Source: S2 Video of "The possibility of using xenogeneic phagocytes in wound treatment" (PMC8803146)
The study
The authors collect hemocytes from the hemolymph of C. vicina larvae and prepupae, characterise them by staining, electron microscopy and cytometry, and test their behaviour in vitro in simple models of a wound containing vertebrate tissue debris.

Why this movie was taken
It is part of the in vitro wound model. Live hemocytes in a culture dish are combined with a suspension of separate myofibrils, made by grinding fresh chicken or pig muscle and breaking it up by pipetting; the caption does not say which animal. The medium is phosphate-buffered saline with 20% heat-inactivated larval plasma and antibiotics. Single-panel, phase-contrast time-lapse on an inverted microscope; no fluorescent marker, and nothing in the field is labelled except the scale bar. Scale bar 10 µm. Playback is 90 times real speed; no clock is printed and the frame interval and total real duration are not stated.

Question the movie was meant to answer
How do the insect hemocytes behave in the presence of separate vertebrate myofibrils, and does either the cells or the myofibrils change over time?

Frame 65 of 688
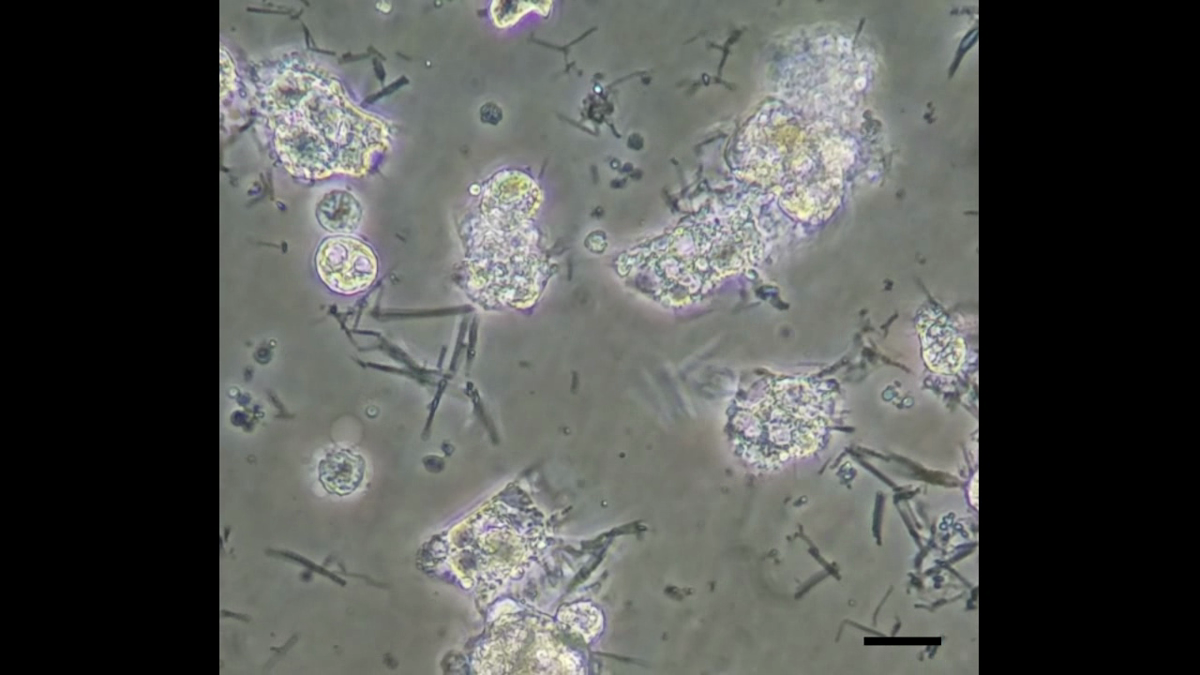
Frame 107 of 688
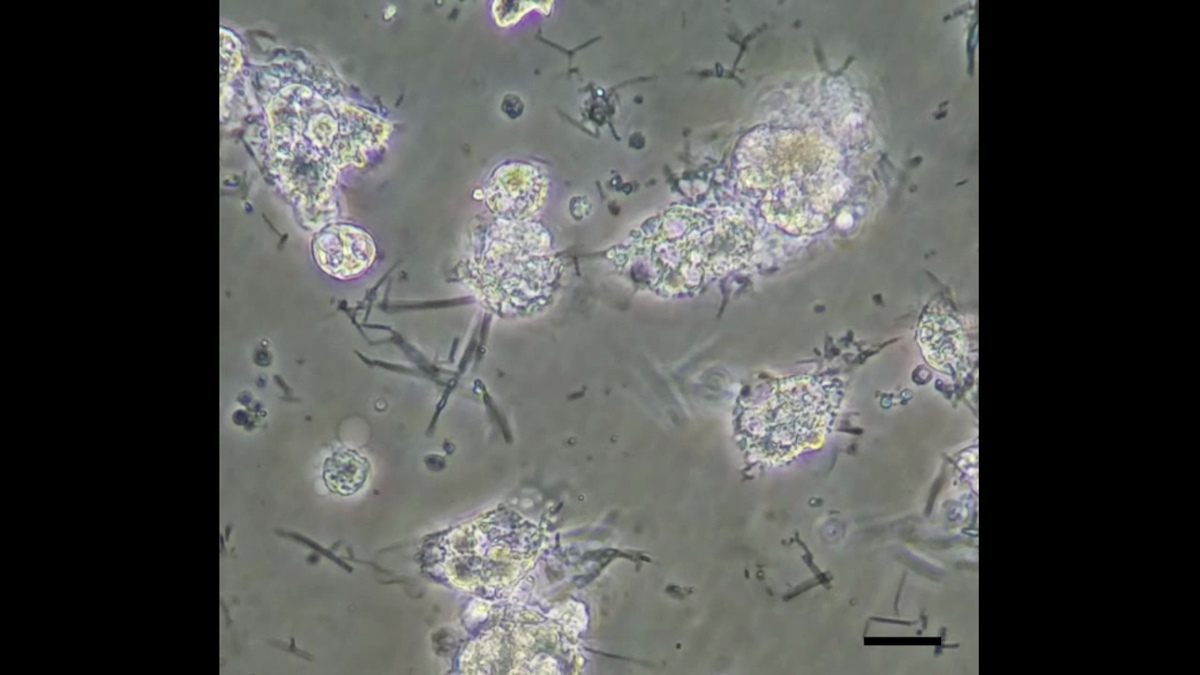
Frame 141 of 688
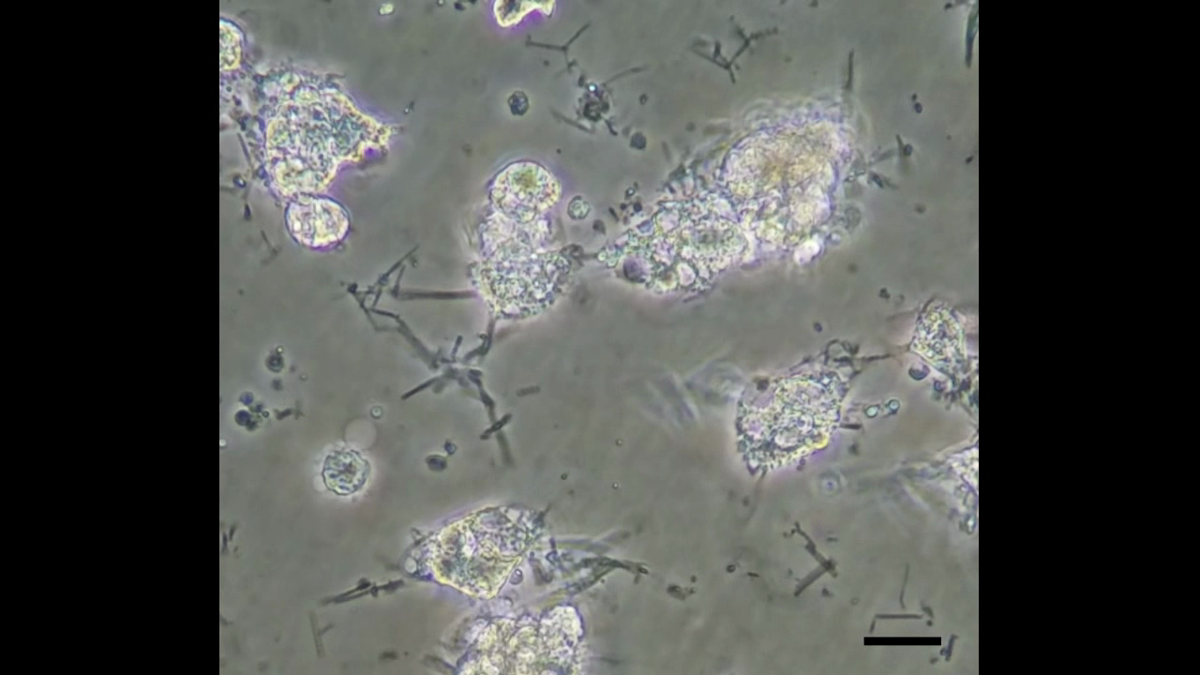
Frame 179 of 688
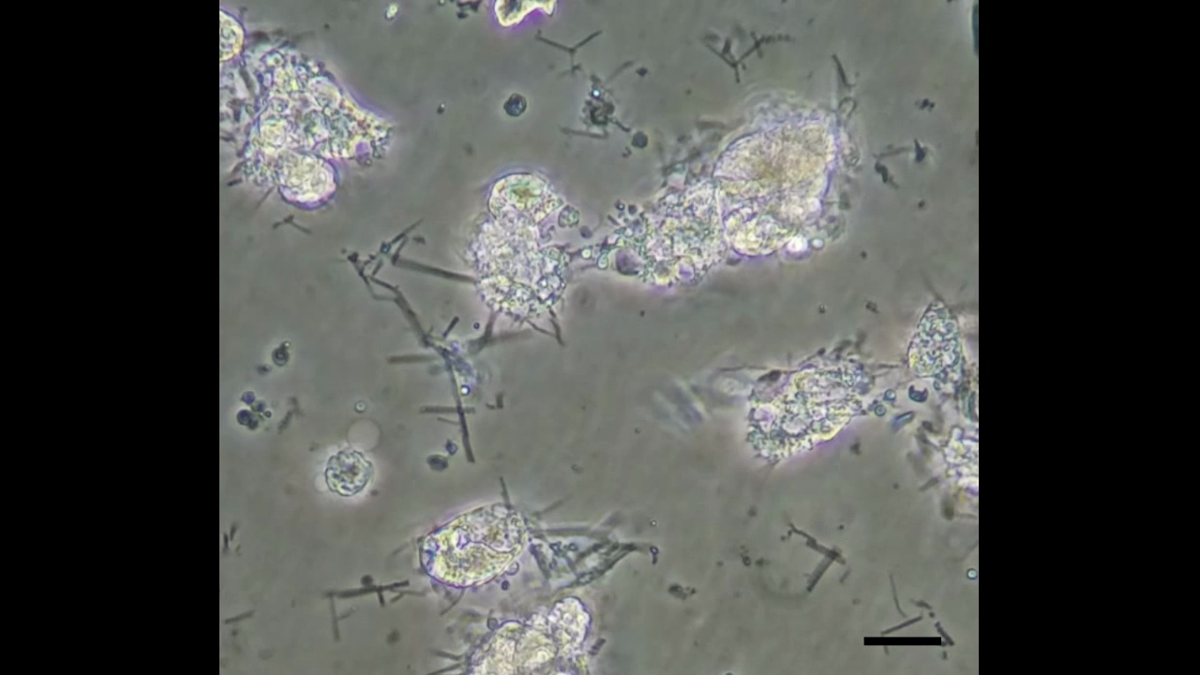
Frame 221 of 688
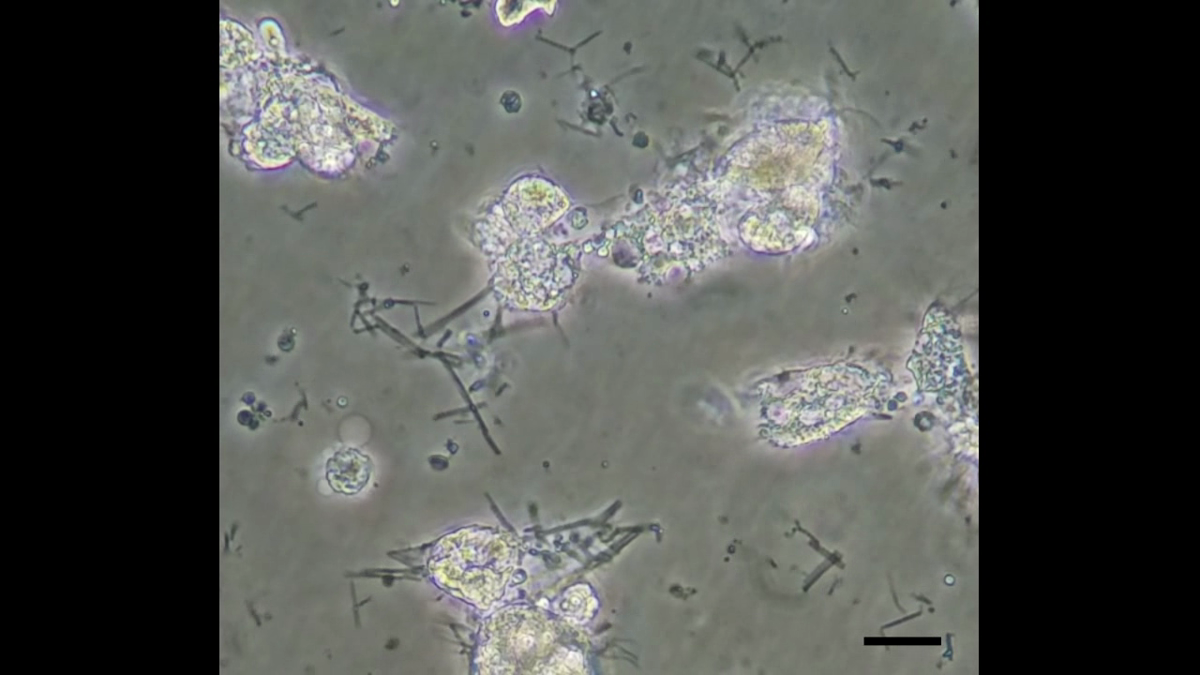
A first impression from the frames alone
Hemocyte contacts that carry myofibril debris seem to survive tension better than bare ones. Seen: the trio-tapered cell contact formed around a debris knot. The later granular partner-tip cell neck holds the rod network and thins, but lasts to the end. The fringed cell and its neighbour close along a debris strand and stay joined. The oval cell and lowest clump meet with little debris between them, part by about 263 and rejoin. The partner-companion contact, which shows no obvious rod bridge, breaks between 511 and 547. Inference: rods may reinforce or glue hemocyte-hemocyte junctions, so debris would become part of a wound plug and not only cargo. The sample is very small, and one rod lies near the broken contact.

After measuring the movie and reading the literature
Muscle debris does not clearly strengthen cell contacts
Fly blood cells sometimes meet across strands of muscle debris, but in this one movie the debris then goes from view or moves aside, and two contacts without a visible rod in them lasted hundreds of frames, so strengthening of contacts by debris is not shown.

The tests that could decide this claim cannot be run here: blind lifetimes over many pairs, separation forces, optical sections, and controls without debris or with inert rods. What remains is five contacts in one movie, chosen after their outcome was known. The individual events are mostly real; the contrast drawn from them is not supported.

Two contacts form across debris. The trio and the tapered cell meet over a dark knot at frames 85-141. Dark material at that spot is 3-6% at 95-141 and zero at sampled frames from 161, while bright cell material fills it. The fringed cell and its neighbour are linked by a strand until about 181. It goes from view while a gap remains, and the lasting direct contact shows no rod. So 2 of 2 debris-formed contacts outlive their visible debris. A third, between granular partner and tip cell, existed from frame 1 and held rods at about 411-589. The rod's end then slid out, and a pale strand still joins the cells at the last frame.

The contacts called bare are not short-lived. Companion and partner touch at every sampled frame from 1 to 511-515 with no rod seen in the face. They part at about 519-537, as their centres move from 8.1 to 11.4 µm apart over 497-541. A rod runs beside the break, but tracking does not show it fixed to both cells. Oval cell and clump part twice, then stay together for about 340 frames.

One count does favour the reader: 3 of 3 contacts that ever held debris survived, and 0 of 2 others stayed unbroken (p = 0.10). If the rod beside the companion counts, this is 3 of 4 against 0 of 1 (p = 0.4). My rod detector is also weak: its 2-3% values are near its error, and it missed a rod visible in a neck.

The simplest account is shared food: cells converge on debris, take it up or displace it, and adhere directly; later partings follow cell movement and adhesiveness. Positions and partings are seen; uptake, adhesion, tension and cause are untested. S1 shows one long neck without a visible rod; S3 cannot resolve the question.

The paper reports engulfment and cooperation but, in the passages read, no contact scoring; Fig 5 shows large-fibre uptake only. The nearest opened paper, PMC6889498, already shows hemocytes gathering around particles through sticky nets.

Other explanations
(a) Rods reinforce or glue junctions: about 8%. For: 3 of 3 contacts that ever held debris survived, 0 of 2 others stayed unbroken; one-sided Fisher p = 0.10, on contacts picked after the outcome was known. If the rod by the companion counts as a debris contact: 3 of 4 against 0 of 1, p = 0.4 (my arithmetic). Against: long rod-free contacts, and debris gone from survivors.
(b) Debris helps cells meet but does not change lifetime: part of the best account; 2 of 2 formation events fit, cause untested.
(c) Adhesiveness differs by cell: the companion is smooth and rounded when it leaves, while debris-holding cells are spread or granular: about 12%. Against: n = 1, and the companion also holds a rod.
(d) Secreted material or cell threads hold the contacts, with rods caught passively: about 5%. Pale strands are seen but not identified.
(e) Overlap in projection: about 5% as the whole account. It could explain apparent rods in necks, not the real break in contact 5.

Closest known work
PMC6889498 (nearest; passages opened): live cricket hemocytes gather into clusters with E. coli or Sephadex beads through sticky nets; cells alone form no large clusters. Same: foreign material goes with hemocyte gathering. Differs: species and particles; no comparison of contact lifetime in the passages read.
PMC10321396 (review; passages opened): nodules are microbes and hemocytes held by secreted hemocytin. Differs: the secreted protein, not the particle, is the glue.
PMC4015701 (not opened, abstract): hemocytin in silkworm nodules.
PMC5691206 (not opened, abstract): spreading cell aggregates take up microparticles.
PMC8803146 (source; passages opened): engulfment and cooperation.
Left as new: only the untested idea of reinforcement, which this movie does not support.

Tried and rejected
Ridge filter for rods: missed rods visible at frames 511 and 601 and marked cell granules; not used. Dark-pixel test: found control rods at 5% and 13% but 1% at frame 601, a background disc also gave 2% at frame 65, and it read zero in the partner-tip neck where a rod is visible. Its small values (2-3%) are thus near its error, and the visual check carries the case. On the companion's rod side it read 0-8% at 471-519, then 3, 5 and 16% at 525, 535 and 541. Rod tracking: the shaft kept pace with neither cell (525-563: rod +14 px in x, companion -8, partner +28), so my earlier wording that it leaves with the companion is narrowed to 'is seen on the companion later'. A second rounded cell in the upper-left clump lies near a rod, stands apart at about 471-641 and touches again by 687; too out of focus to score. Contact points were clicked by hand, scoring was not blind, frames were sampled, and real frame time is unknown.

